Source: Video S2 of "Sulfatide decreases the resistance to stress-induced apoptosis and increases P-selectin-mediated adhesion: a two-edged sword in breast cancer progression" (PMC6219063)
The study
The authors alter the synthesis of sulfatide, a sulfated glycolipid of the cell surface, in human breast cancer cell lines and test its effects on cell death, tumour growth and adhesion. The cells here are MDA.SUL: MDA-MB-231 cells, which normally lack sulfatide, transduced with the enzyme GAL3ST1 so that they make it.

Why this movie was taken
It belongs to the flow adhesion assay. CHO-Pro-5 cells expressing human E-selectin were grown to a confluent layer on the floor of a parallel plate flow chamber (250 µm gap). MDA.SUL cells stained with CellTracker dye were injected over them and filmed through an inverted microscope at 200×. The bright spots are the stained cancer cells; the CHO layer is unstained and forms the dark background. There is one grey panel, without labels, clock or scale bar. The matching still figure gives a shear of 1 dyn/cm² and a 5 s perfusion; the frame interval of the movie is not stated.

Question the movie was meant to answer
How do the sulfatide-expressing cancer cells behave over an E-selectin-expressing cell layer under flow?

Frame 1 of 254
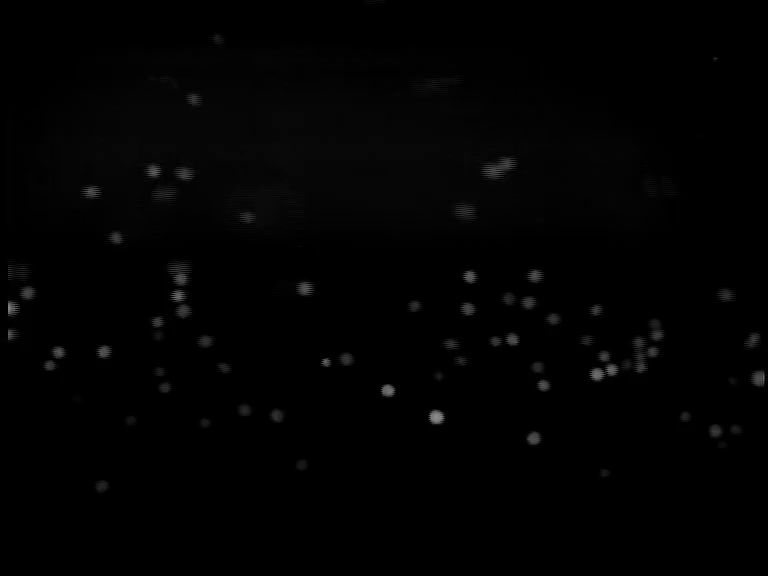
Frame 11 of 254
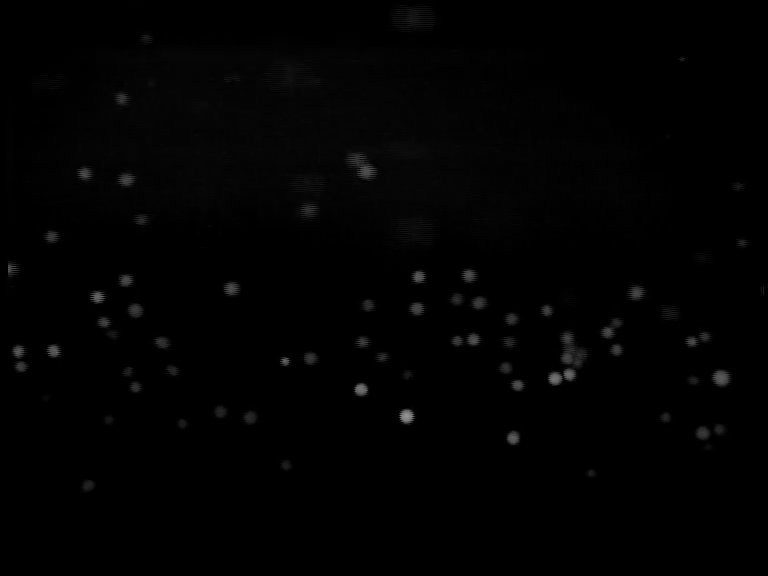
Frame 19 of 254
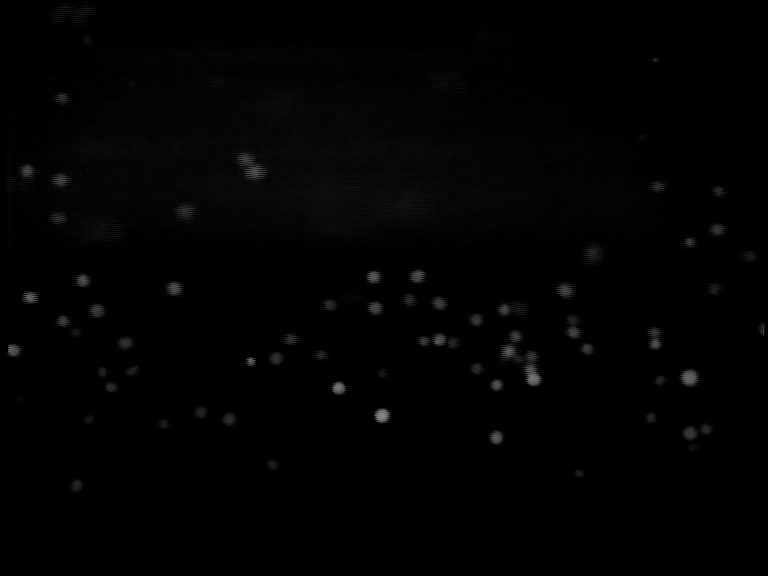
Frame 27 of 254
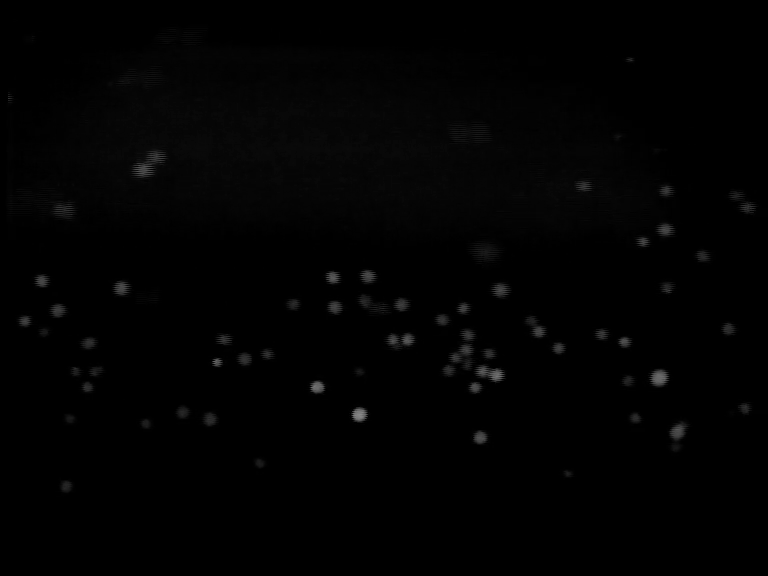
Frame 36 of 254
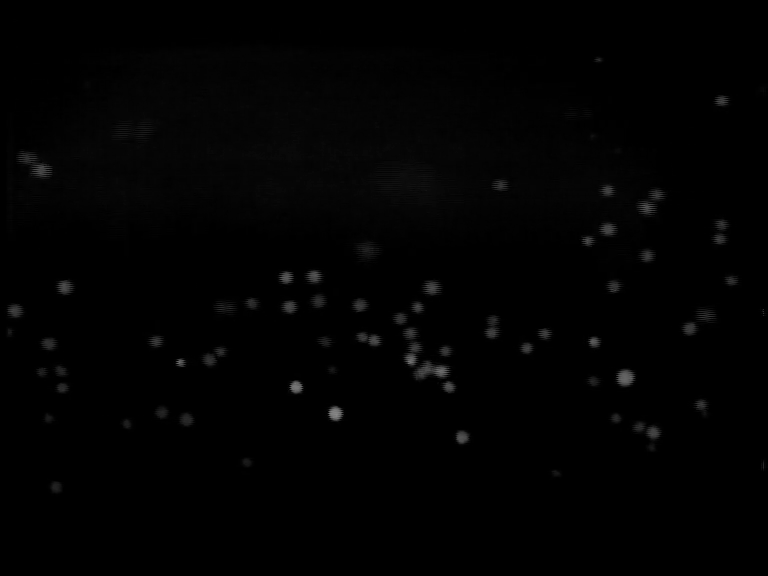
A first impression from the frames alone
Tumbling doublets act as shear gauges and suggest real shear several-fold below the nominal 1 dyn/cm2. Seen: the first doublet swaps leaders about every 11-12 frames, and another about every 17. Turns therefore take roughly 23 and 34 frames. A tiny fast speck moves about 10 sheet pixels per frame, and its two interlaced images lie about half that apart, so saved frames look like consecutive video frames. Established: two touching equal spheres in simple shear turn once per about 15.6 divided by shear rate. Inference: local shear rate is about 0.45-0.7 per frame. At 25-30 full frames/s this is about 11-20 per second, or roughly 0.1-0.2 dyn/cm2 in a watery medium. Reaching 1 dyn/cm2 would need well over 100 frames/s. Either the recording was fast, these lanes are under weaker shear, or the nominal stress did not apply. If shear was this low, the rarity of capture is more telling.

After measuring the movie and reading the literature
Tumbling cell pairs suggest weaker flow than stated
All 18 cell pairs that could be timed turned over so slowly as they drifted past that the flow around them appears to be at least five times weaker than the force stated for this experiment.

What could not be tested comes first. There is no pump log, tracer bead or video metadata, and my doublet tracker cannot see turns as fast as 1 dyn/cm2 would cause: it found 0 of 14 synthetic ones. The claim therefore covers only the doublets timed, with single-cell speeds as support.

Two touching cells in shearing fluid turn over at a rate set by the local shear, whatever the lens or cell size (established theory). The first reader saw two such pairs and suspected weak flow. The observation holds. The first pair changes tilt at about frames 9.5, 20.5 and 31. Of 79 close pairs, 18 swapped at least twice, giving 39 half-turns of 10 to 54 frames, median 17.5. Randomly re-timed pairs did so in 34 of 1285. Synthetic doublets in the slow range were found in 41 of 42 cases.

The sideways velocity gradient is not the driver: 0 of 79 pairs reverse their cross-stream order, though I ran no synthetic in-plane control. Speed divided by the shear estimate puts the pairs 1.3 to 2.45 cell radii above the floor, where settled pairs belong.

Time scale: odd and even lines are half a step apart, so frames are consecutive interlaced video, normally 25 per second at this size. Time-labelled panels in Fig S2B match frames 125 to 250 over 4.5 s, about 28 per second; spacing is uneven, with one panel apparently skipped (by eye). More than 100 per second does not fit.

At 25 frames/s, 18 of 18 doublets read below one fifth of the nominal shear rate and 9 of 18 below one tenth, or about 0.03 to 0.2 dyn/cm2 in watery medium (inference). Nearness to the floor may account for up to about 2-fold (not measured). Single cells agree: 98.5% of moving segments here and all in the P-selectin movie stay at or below 13.5 pixels per frame, against 14 to 16 expected. In the P-selectin movie no doublet could be timed (0 of 8).

The cause is untested. Lanes differ strongly across the field. Tracked cells slow in both movies, and 8 of 11 doublets turn more slowly with time, but 2 speed up. A clip from the paper's 0.15 dyn/cm2 step is possible.

That chambers miss nominal stress is known (PMC1526737). Both movies run at similar speed, so this does not overturn their P- versus E-selectin contrast. I do not accept that low shear makes rare capture 'more telling': selectin bonds can need a minimum shear (established).

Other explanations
1. High-speed recording, nominal stress right. Needs about 140 fps for the fastest doublet and 240 for the median. Against: interlaced half-step offsets and Fig S2B labels of about 25-28 fps. About 0.03.
2. In-plane tumbling driven by the sideways velocity gradient. Against: 0 of 79 pairs reverse cross-stream order; the first doublet visibly swings back through upright. No synthetic in-plane control. About 0.03.
3. Only slow edge lanes were timed, nominal shear elsewhere. For: speed falls from about 5.5 to 1.1 px/frame between y 290 and 500; fast doublets would be missed. Against: on the fast half (y 100-290) only 2.2% of segments exceed 13.5 px/frame, and the P-selectin movie, without a clear sideways gradient, is equally slow. Explains the spread; about 0.15 as the whole deficit.
4. Weak bonds or floor drag slow the cells. For: cells are near the floor. Against: 18 of 1697 segments stationary, rotation and speed agree with passive motion, paper reports no interaction. About 0.08.
5. Clip from the 0.15 dyn/cm2 step (series). It is compatible with the claim; about 0.25 as its cause, untested.

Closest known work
Nearest: PMC1526737 (opened). Modelling and micro-PIV show flow chambers set to 1 or 10 dyn/cm2 often miss target; one ran 0.15-1 dyn/cm2 along its midplane for a 1 dyn/cm2 target. Same: nominal stress not delivered uniformly. Left as new here: only the use of cell doublets already in a published movie, and this dataset's value.
PMC4968475 (opened): single-sphere speed and rotation near a channel floor; 0.1 dyn/cm2 is 11.1 s-1. Same physics, no doublets.
PMC3073947 (opened): 254 um chamber checked by PIV with a 20 um cell layer.
PMC3281875, PMC5663538 and PMC6722823: openings only.
The 15.6/shear-rate period is classical theory (established); no open paper giving it was found.

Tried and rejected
Two-Gaussian fit of the first doublet failed. Loose swap detection gave spurious half-turns of 2.5-4.4 frames; replaced by hysteresis. Sideways gradient as driver of the tumbling: rejected. Doublet gauge in the P-selectin movie: too few pairs (0 of 8), no test. Synthetic doublets showed the pipeline misses half-turns of 1.8 frames (0/14) and some at 3.6 (9/14), so absence of fast doublets is not used as evidence. No video metadata.

